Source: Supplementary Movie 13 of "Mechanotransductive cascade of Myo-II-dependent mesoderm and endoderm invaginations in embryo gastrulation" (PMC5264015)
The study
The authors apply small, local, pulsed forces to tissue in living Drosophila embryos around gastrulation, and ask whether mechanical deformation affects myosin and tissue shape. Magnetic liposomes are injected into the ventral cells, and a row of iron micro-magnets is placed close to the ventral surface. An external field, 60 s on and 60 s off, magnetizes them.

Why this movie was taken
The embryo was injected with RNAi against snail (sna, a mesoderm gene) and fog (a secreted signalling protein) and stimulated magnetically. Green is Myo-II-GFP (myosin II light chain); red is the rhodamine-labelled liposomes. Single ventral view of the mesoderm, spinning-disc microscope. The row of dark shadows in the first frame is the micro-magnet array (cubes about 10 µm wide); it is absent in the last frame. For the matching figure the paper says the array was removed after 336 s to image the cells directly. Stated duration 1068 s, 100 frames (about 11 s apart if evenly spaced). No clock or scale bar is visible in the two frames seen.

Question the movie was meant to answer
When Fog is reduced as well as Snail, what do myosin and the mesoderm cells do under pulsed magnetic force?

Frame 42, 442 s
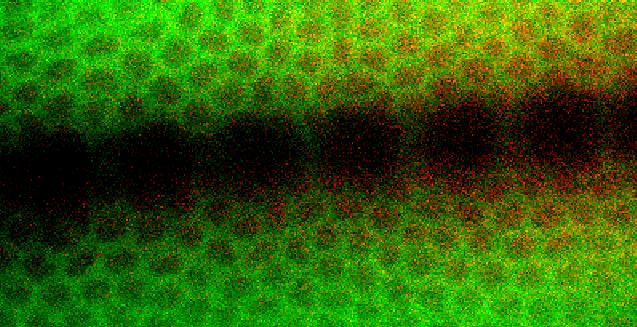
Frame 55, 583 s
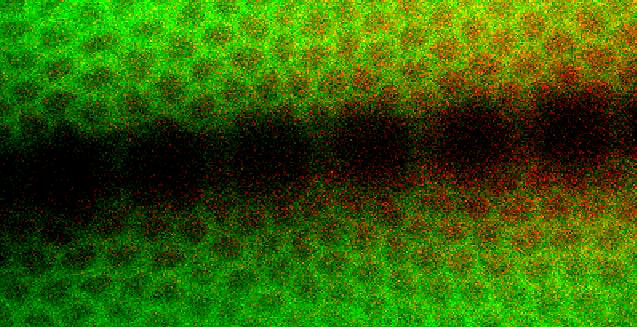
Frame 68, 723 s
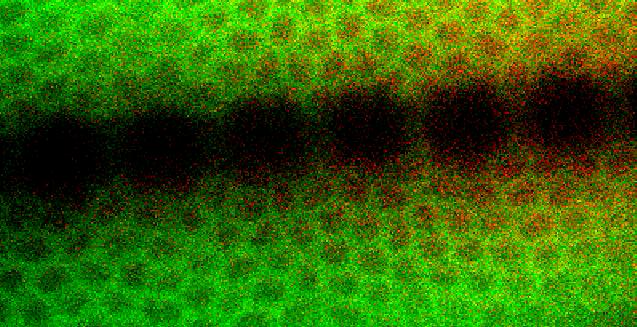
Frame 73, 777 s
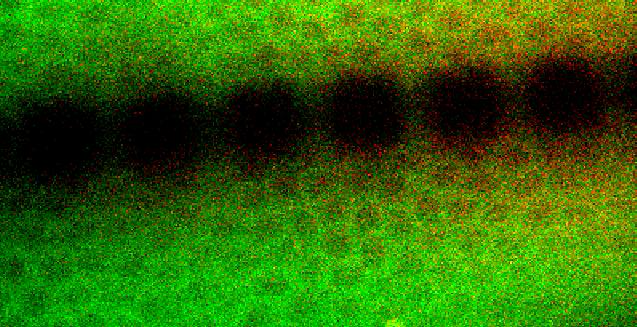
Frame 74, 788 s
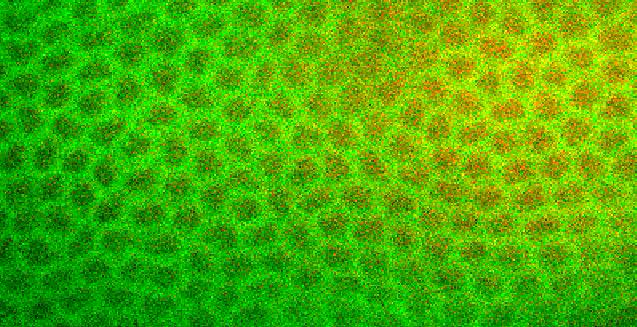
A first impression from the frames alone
Sheet lengthens along the row without matching narrowing and without visible polarised reporter at cell borders. From the tracking in the notes: the ends separate by about 5% from 378 to 777 s and about 9% more after withdrawal, with little narrowing across the row. Known: germ-band extension elongates the ventral tissue and can continue in fog mutants, but its intercalation normally couples lengthening to narrowing and involves myosin enriched at particular junctions. Here the reporter stays diffuse in this plane. Inference: the visible cells may be stretched passively by neighbouring tissue, so they may be deformed for minutes without recruiting the reporter. That would be an internal, magnet-independent test of the claim that deformation is insufficient without Fog.

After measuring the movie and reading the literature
Ventral cell sheet stretches lengthwise without narrowing
In the one fly embryo available with Snail and Fog reduced, the ventral cell sheet lengthened by about 7.5% in four minutes with no narrowing and only 3 of 299 neighbour links lost, but the cause was not tested and the movie looks too deep in the cells to show whether myosin responded.

First, what cannot be tested here: whether apical myosin responds, whether the stretch is passive, and whether it happens in other sna fog embryos. The sample is one embryo. The second file offered for this genotype, Movie 17, is this same recording in all 100 frames.

The movement itself is real in the image plane. After magnet withdrawal, 140 of 170 tracked nuclei could be followed to the end. They separate by 7.5% along the former row and by 0.0% across it, with a small shear. A second method gives 7.6% and 0.7%, and artificial stretches, including one with narrowing, were recovered accurately. Earlier, frames 37-73 give 5.5% along but also 3.6% across, mostly in the later half, so that part is less secure.

Most of the lengthening is wider spacing between persisting neighbours: 6.4%, with 3 of 299 links lost. Nuclei lengthen only weakly. The sheet gains area rather than converging. The strain is uneven, from 1% to 11.6% by region. Nuclear contrast also rises, so a change of depth cannot be excluded without a stack. The rate does not decay after withdrawal, which argues against recoil, but its rise within that period is weak.

The best account is pull from neighbouring tissue near the start of axis extension, an inference. Published work finds this signature in ectoderm, without mesoderm invagination, and ascribes it to the posterior endoderm. Fog loss should weaken that source, but knockdown is partial, and fog mutants also form folds that stretch nearby cells. Controls are mixed. One of three measured no-field movies, sna RNAi alone, lengthens about 5.3% before partly reversing, so neither magnets nor Fog loss is needed for some stretch; two do not lengthen. None is stage-matched.

The proposed test of Fog fails for lack of a view. Border signal is nearly even; a late difference of 0.019 +/- 0.010 leans towards germ-band polarity, and an added 5% would have been detected. But the plane shows nuclei, and the response in question is apical. Absence here does not show that deformation is insufficient without Fog.

The source passages and the figures of this experiment, Fig 5c and Supp Fig 8c, do not report the lengthening. The magnets leave at nominal 788 s, not 336 s, so rates are provisional. What remains new is a strain measurement in one embryo's uninvaginated ventral cells, a modest case of a known kind.

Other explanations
1) Local stretch beside an ectopic fold, a subtype of external pull: about 20%. For: folding in fog mutants stretches cells locally; strain is patchy. Against: no fold is visible in the field.
2) Depth, tilt or curvature change as main cause after withdrawal: about 15%. For: frames 55-73 are almost isotropic; nuclear contrast rose about 6-11% in all six x-bins from frames 76-80 to 96-100 and middle nuclei are fainter, so the sampled depth may have changed. No 3D stack tests this. Against: ventral curvature should be greater across than along, so depth change should appear across first, yet that is 0 (inference).
3) Magnetic force or recoil after removing the array: about 5%. For: rate is higher after withdrawal than before. Against: it does not decay during frames 77-100, and the simulated in-plane force acts across the row. No matched no-field embryo tests it.
4) Active convergent extension by intercalation: about 3%. For: all 3 exchanges have germ-band orientation, and the late reporter difference leans the same way. Against: 3 of 299 links, no narrowing.
5) Divisions or scale change: about 2%. No divisions noticed; scale is checked only while magnets are present.

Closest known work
Nearest: PMC4636290 (opened, passages read): AP elongation of germ-band ectoderm with area increase, attributed to posterior endoderm pull; remains without mesoderm invagination; in fog mutants no onset gradient in anterior views, but ectopic folds stretch cells strongly. Same: AP stretch with area gain. Differs: ectoderm only (mesoderm excluded), membranes tracked, no sna fog knockdown or magnets.
PMC11081494 (opened, passages read): twist mutants have raised AP cell elongation; states that in snail mutants uninvaginated mesoderm stays at the surface without contractility. Differs: mesoderm excluded.
PMC13060839 (opened, passages read): preprint model with posterior germ band stretched by external stress. Differs: model of germ band.
Left as new: a measured strain in the uninvaginated ventral cells of one sna fog RNAi embryo. Others appeared only in search lists.

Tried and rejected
Myosin-driven convergence and magnet recoil were considered and found unlikely; scale change was excluded only before withdrawal. Movie 17 was tried as a second sna fog embryo and is the same content. Controls gave mixed results: 1 of 3 partly lengthens, 2 of 3 do not. My first report understated that partial match, called the shear negligible and the nuclear contrast steady, and applied the magnet ruler too widely; these are corrected. The added-signal test placed the signal exactly where it was measured, so it is favourable. No real positive for Myo-II-GFP (s13, indented sna mutant) was opened. First script failed on an import.

